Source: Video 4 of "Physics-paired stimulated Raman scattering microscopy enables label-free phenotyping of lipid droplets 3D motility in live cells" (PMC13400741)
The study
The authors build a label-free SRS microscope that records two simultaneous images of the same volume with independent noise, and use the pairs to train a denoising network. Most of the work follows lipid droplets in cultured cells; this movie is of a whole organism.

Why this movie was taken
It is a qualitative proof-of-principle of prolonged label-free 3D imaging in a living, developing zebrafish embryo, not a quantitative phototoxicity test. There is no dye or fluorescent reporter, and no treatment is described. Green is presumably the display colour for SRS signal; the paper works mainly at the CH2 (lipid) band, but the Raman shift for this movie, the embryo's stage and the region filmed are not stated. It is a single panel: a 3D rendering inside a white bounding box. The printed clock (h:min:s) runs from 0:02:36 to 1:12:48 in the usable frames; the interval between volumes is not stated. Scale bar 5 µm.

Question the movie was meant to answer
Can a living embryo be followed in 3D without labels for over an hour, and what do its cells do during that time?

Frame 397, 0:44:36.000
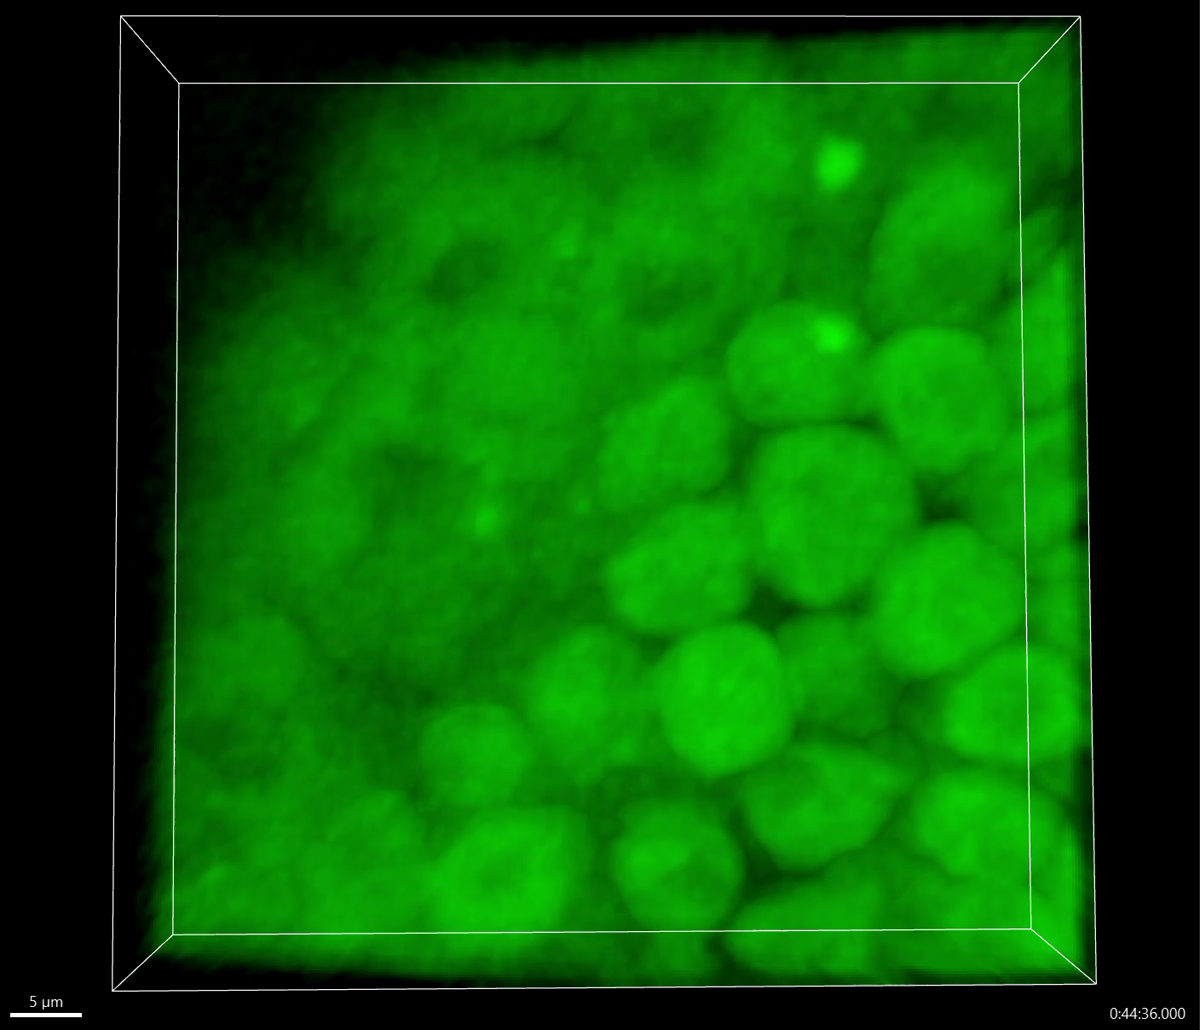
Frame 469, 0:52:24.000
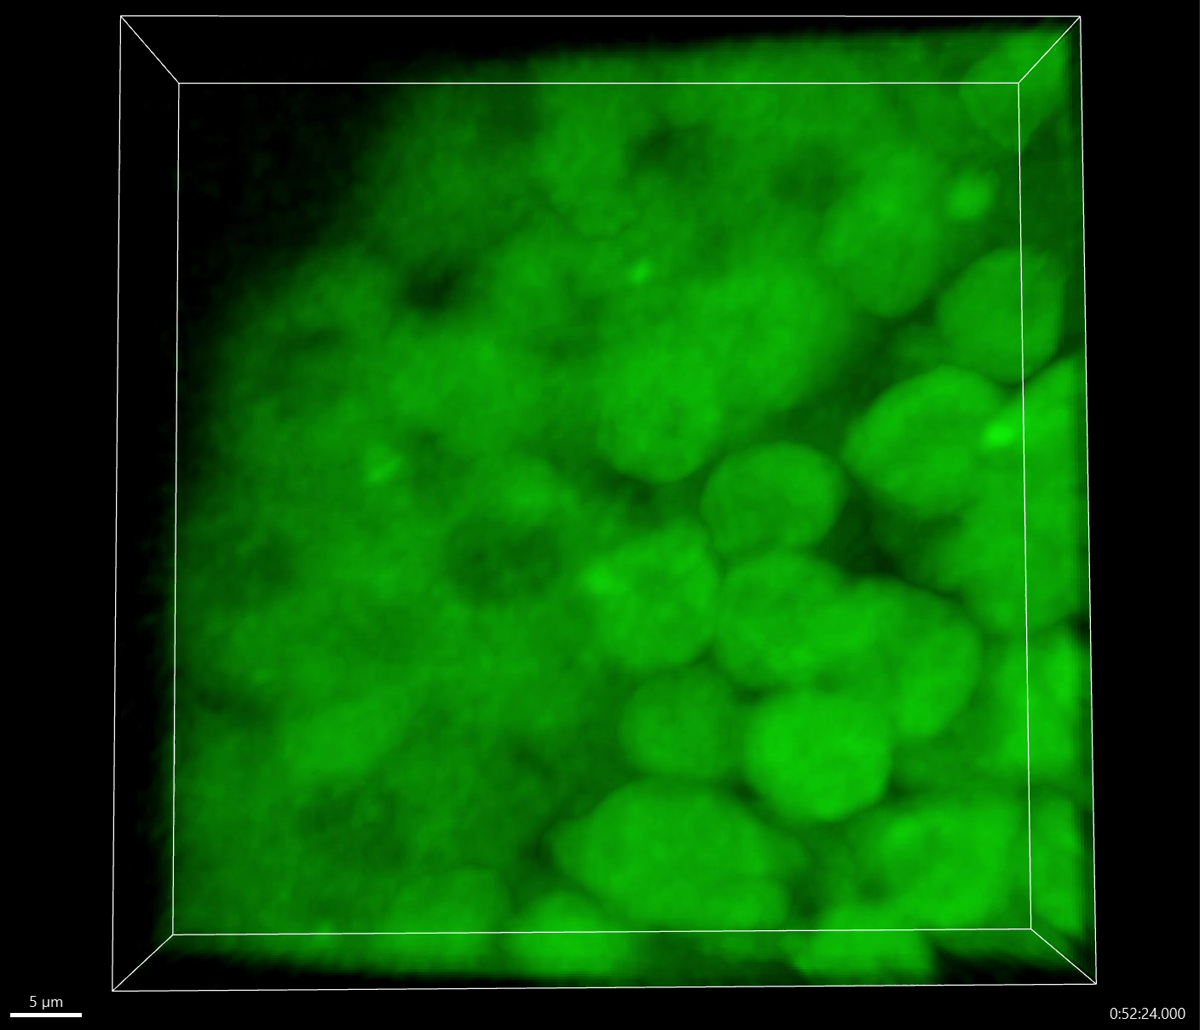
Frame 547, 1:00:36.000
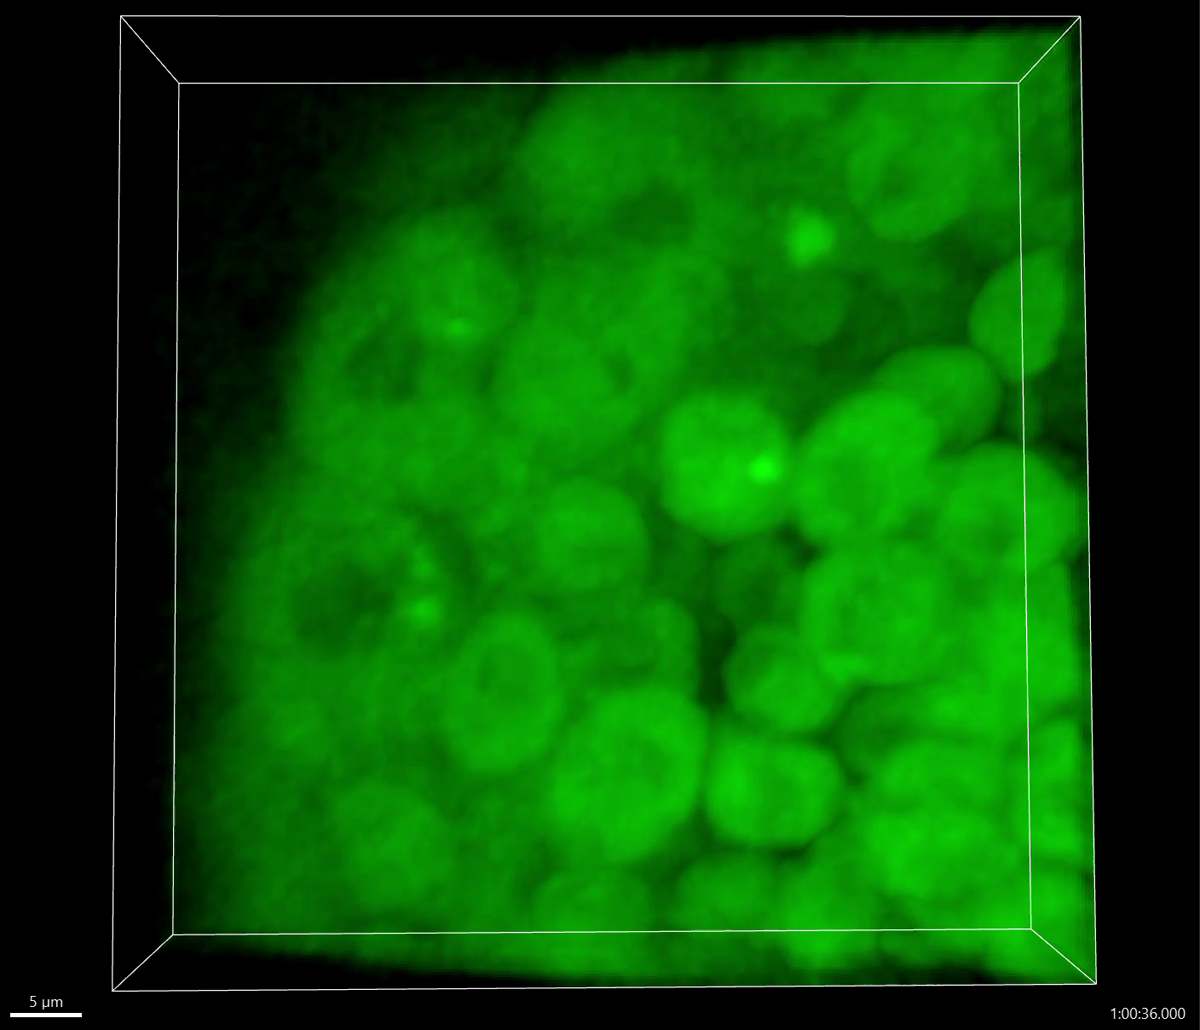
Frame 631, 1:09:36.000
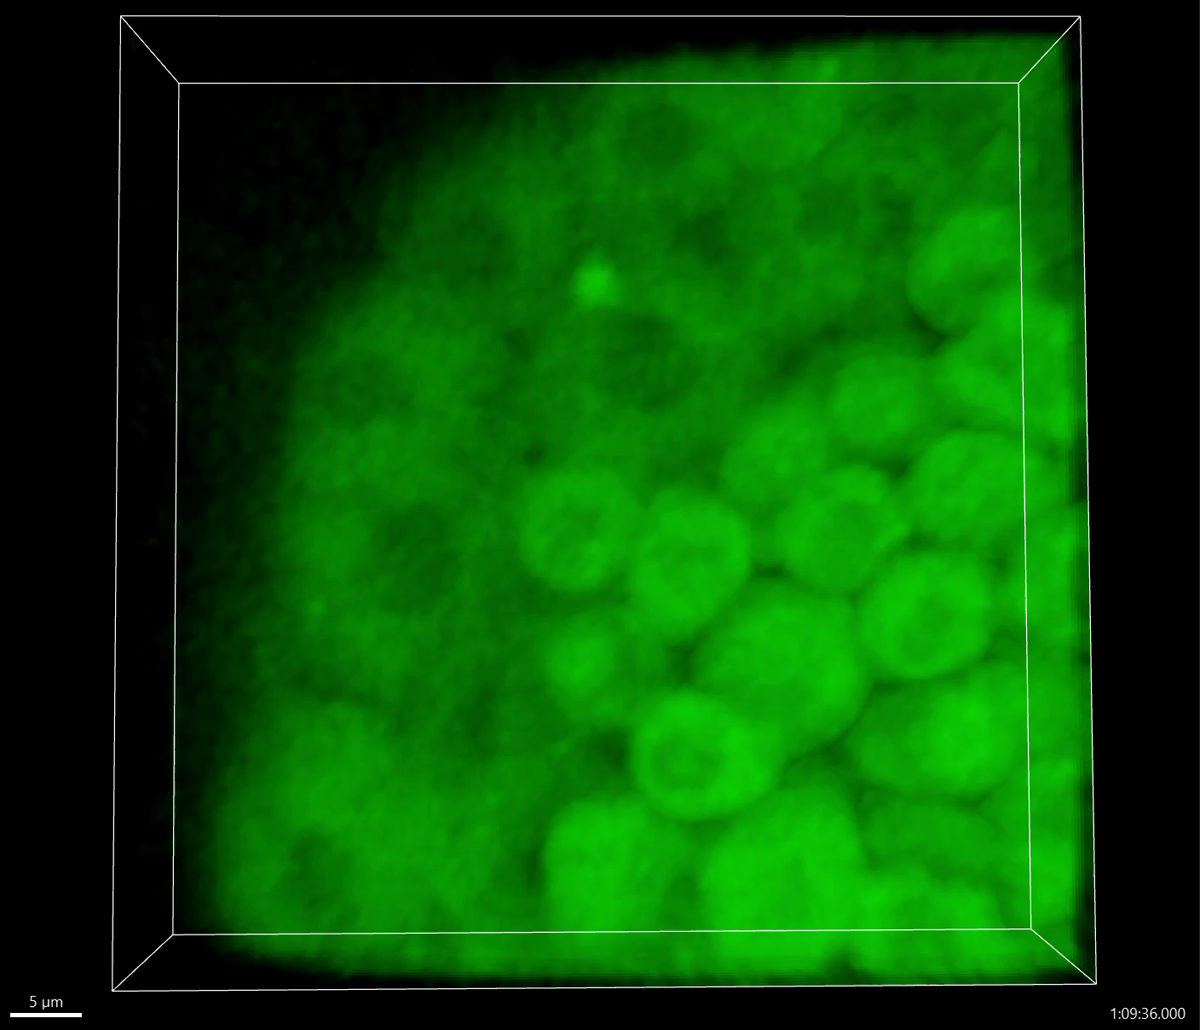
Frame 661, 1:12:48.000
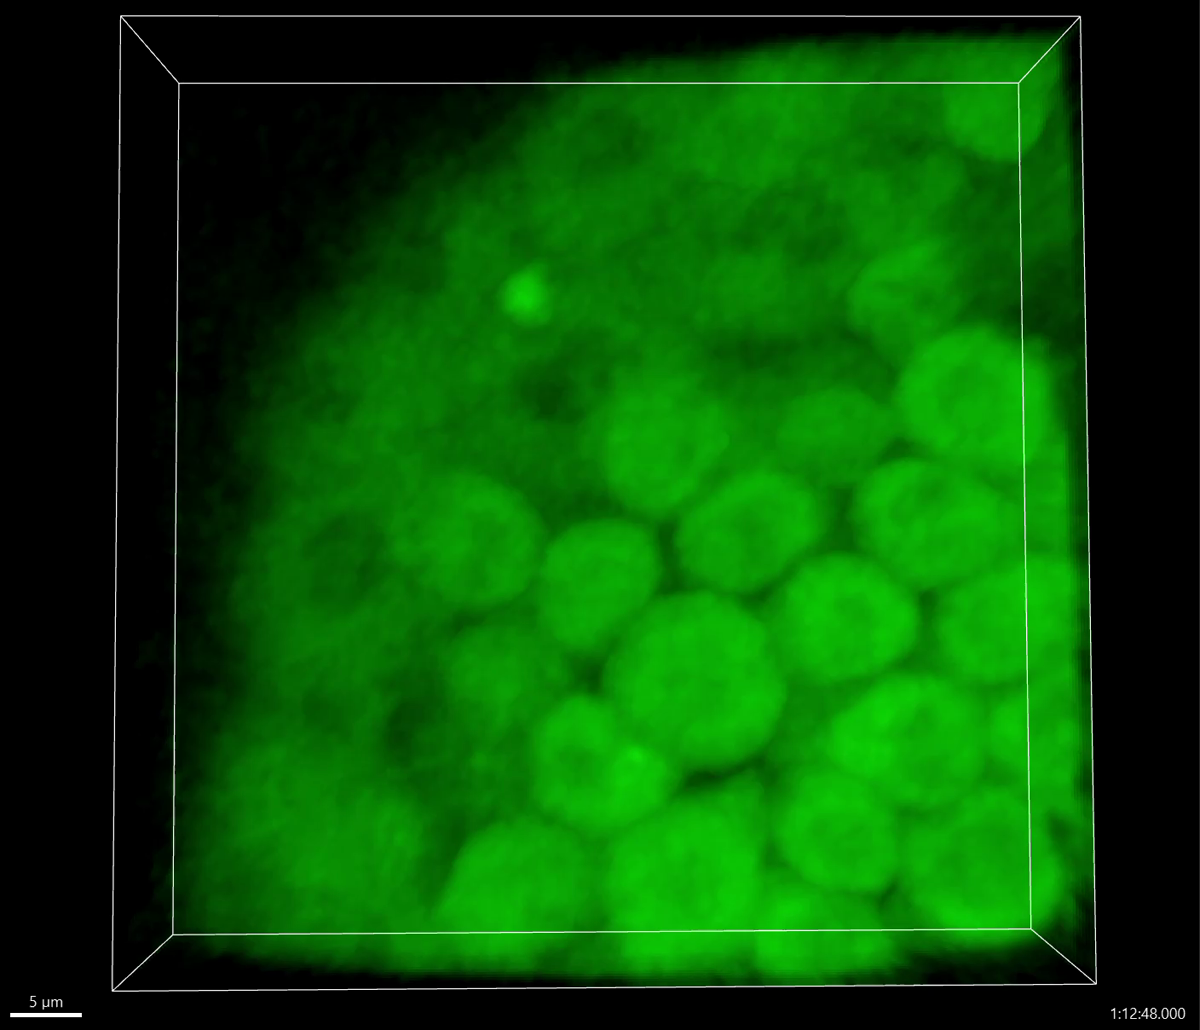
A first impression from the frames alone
The smooth layer becomes lumpy and scalloped around the reversal, then flattens again. Seen: up to about 44 min the layer is nearly smooth with sparse dim nuclei. From about 48 min rounded, cell-sized contours appear within it and along its outer margin, remain through about 1:00-1:02, and are much weaker by 1:07. The change brackets the directional reversal at about 52:30. Inference: layer cells may bulge when in-plane tension drops or the sheet is compressed, which would link shape and reversal to a mechanical event. Alternatively, a tilt brings underlying rounded cells or curved cell faces into the projection. The earlier notes do not explain this structure.

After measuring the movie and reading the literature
Fish embryo's outer cells look briefly lumpy
For about 15 minutes the outer cell layer of one filmed zebrafish embryo looks lumpy and notched, probably largely because edge cells drop out of the imaged block and deeper cells show through, although a modest real bulging of the layer cannot be ruled out.

The deciding test, z-sections through the outer surface, cannot be run: there is one embryo, one episode and one rendered view. What follows is about how the layer looks, and its cause is inferred.

The movie shows rounded deep cells beside a compact layer, presumably the enveloping layer, that curves away at the upper left. The first reader saw it go from smooth to lumpy and back around the time the tissue reverses.

Something of that kind is there. Rounded contours appear in the layer from about frames 415-427, clefts and a dark pocket open at 457-487, and the edge is notched until about 563. Layer texture rises by nearly a fifth at 48-56 min while the same measure on deep cells stays level. Edge concavity goes from 15 to 27 to 38 um2 between 48 and 61 min, then back to about 20. But the contrast is overstated: the edge was as concave at 36-44 min as at 61-67, the layer was lumpy in the first frames, and texture rises again at the end.

The mechanical reading is not supported. The lumps begin several minutes before the reversal at 52-53 min, and deep cells reverse along with the layer. Of four pairs of layer nuclei, the two followed before or through onset lengthen and do not shorten; the two followed only at frames 531-563 shorten by 4-7 percent, after the lumps had formed. These are hand positions in projection, so they weaken compression without excluding it.

The edge peak at about 59 min has a plainer source. Both outermost areas tested (2 of 2) fade to near background between frames 519 and 555 in windows moving with the layer, while two inner windows lose 6 and 19 percent. The cells behind them become a new edge, 2.8 um wide at frame 565 against 5.8 at 529. Cells leaving a thin block would look like this, though one area also slips relative to its neighbours and shedding is possible. Some inner lumps look like deep cells seen through the layer; one overlaps a layer nucleus.

Not everything fits. The clefts precede the fading, 4 of 5 edge bumps keep nuclei, which argues against mitotic rounding, and blur alone does not smooth the notches enough. Modest true bulging remains possible.

The paper reports only development and divisions; its still at 0:48:12 falls in the lumpy interval without comment. The nearest paper opened describes transient rounding in myosinVb-deficient periderm. No match to a spontaneous scalloping episode was found in eight searches.

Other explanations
1) Layer cells bulge because in-plane tension drops or the sheet is compressed (reader's inference), about 0.18. Needs shrinking in-plane spacing or a tension test; tension cannot be measured here. Four pairs of layer nuclei, hand positions: P-Q 15.4 um at frame 361, 18.1 at 439, 17.6-18.5 through 563; P-R 13.5 to 16.0 at 361-415; P-S 21.6 to 20.8 and Q-S 36.0 to 33.5 at 531-563. So 2 of 4 lengthened before or at onset (0 of 2 shortened), and 2 of 4 shortened by 4-7 percent, but only at 531-563, after the lumps had formed. Projected distances are altered by tilt and the pairs share nuclei, so this is weak evidence against, not a refutation.
2) Deep cells pressing on the layer, about 0.10: one lump overlaps a layer nucleus; not separable from see-through rendering.
3) Mitotic rounding of layer cells, about 0.07: deep cells divide in the period (elongated cell at 433), but 4 of 5 edge bumps keep a nucleus.
4) Shedding or damage of edge cells, including by light, about 0.05: fits the loss of T and U; no debris identified, no unexposed control.
5) Display scaling, focus jump, splice: rejected; deep-cell texture and brightness are steady.

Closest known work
Nearest opened: PMC8496789 (passages): peridermal cells of myosinVb-deficient zebrafish round up transiently, project from the plane and are reintegrated. Same: transient rounding of surface cells. Differs: mutant, 36-72 hpf, hours to days. Left as new, if real: a group episode of about 15 min in an embryo with no treatment described, near a reversal of tissue motion.
PMC5364273 (passages): surface-layer expansion at doming through lowered surface tension. Differs: low tension goes with expansion; no transient scalloping in the passages read.
PMC13377027 (passages): keratin, recoil and aspiration of the enveloping layer. Differs: imposed stress; no spontaneous scalloping in the passages read.
Not opened, abstracts only: PMC3332010 (in-plane divisions), PMC8034978 (abscission in the surface layer).

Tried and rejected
Polynomial-residual margin roughness: noisy, dependent on contour length. Maximum concavity depth at the 0.65 threshold: dominated by holes in the tissue. Dark-ridge measure: too noisy. Two script runs gave no usable numbers (a check error, a check no output). Automatic refinement of P and Q: positions drifted up to 29 px and P jumped 88 px at frame 563; before that it gave 13.8-15.5 um rising to 17.4-18.8, with an isolated 15.5 at 361. Fixed windows on T and U: confounded by movement, so repeated with co-moving windows. Blur test: blur lowers concavity from 20 to 8 um2 at about 4.3 um edge width, but real frames with 4.4-5.3 um edges keep 13-28 um2, so blur alone does not explain the change.

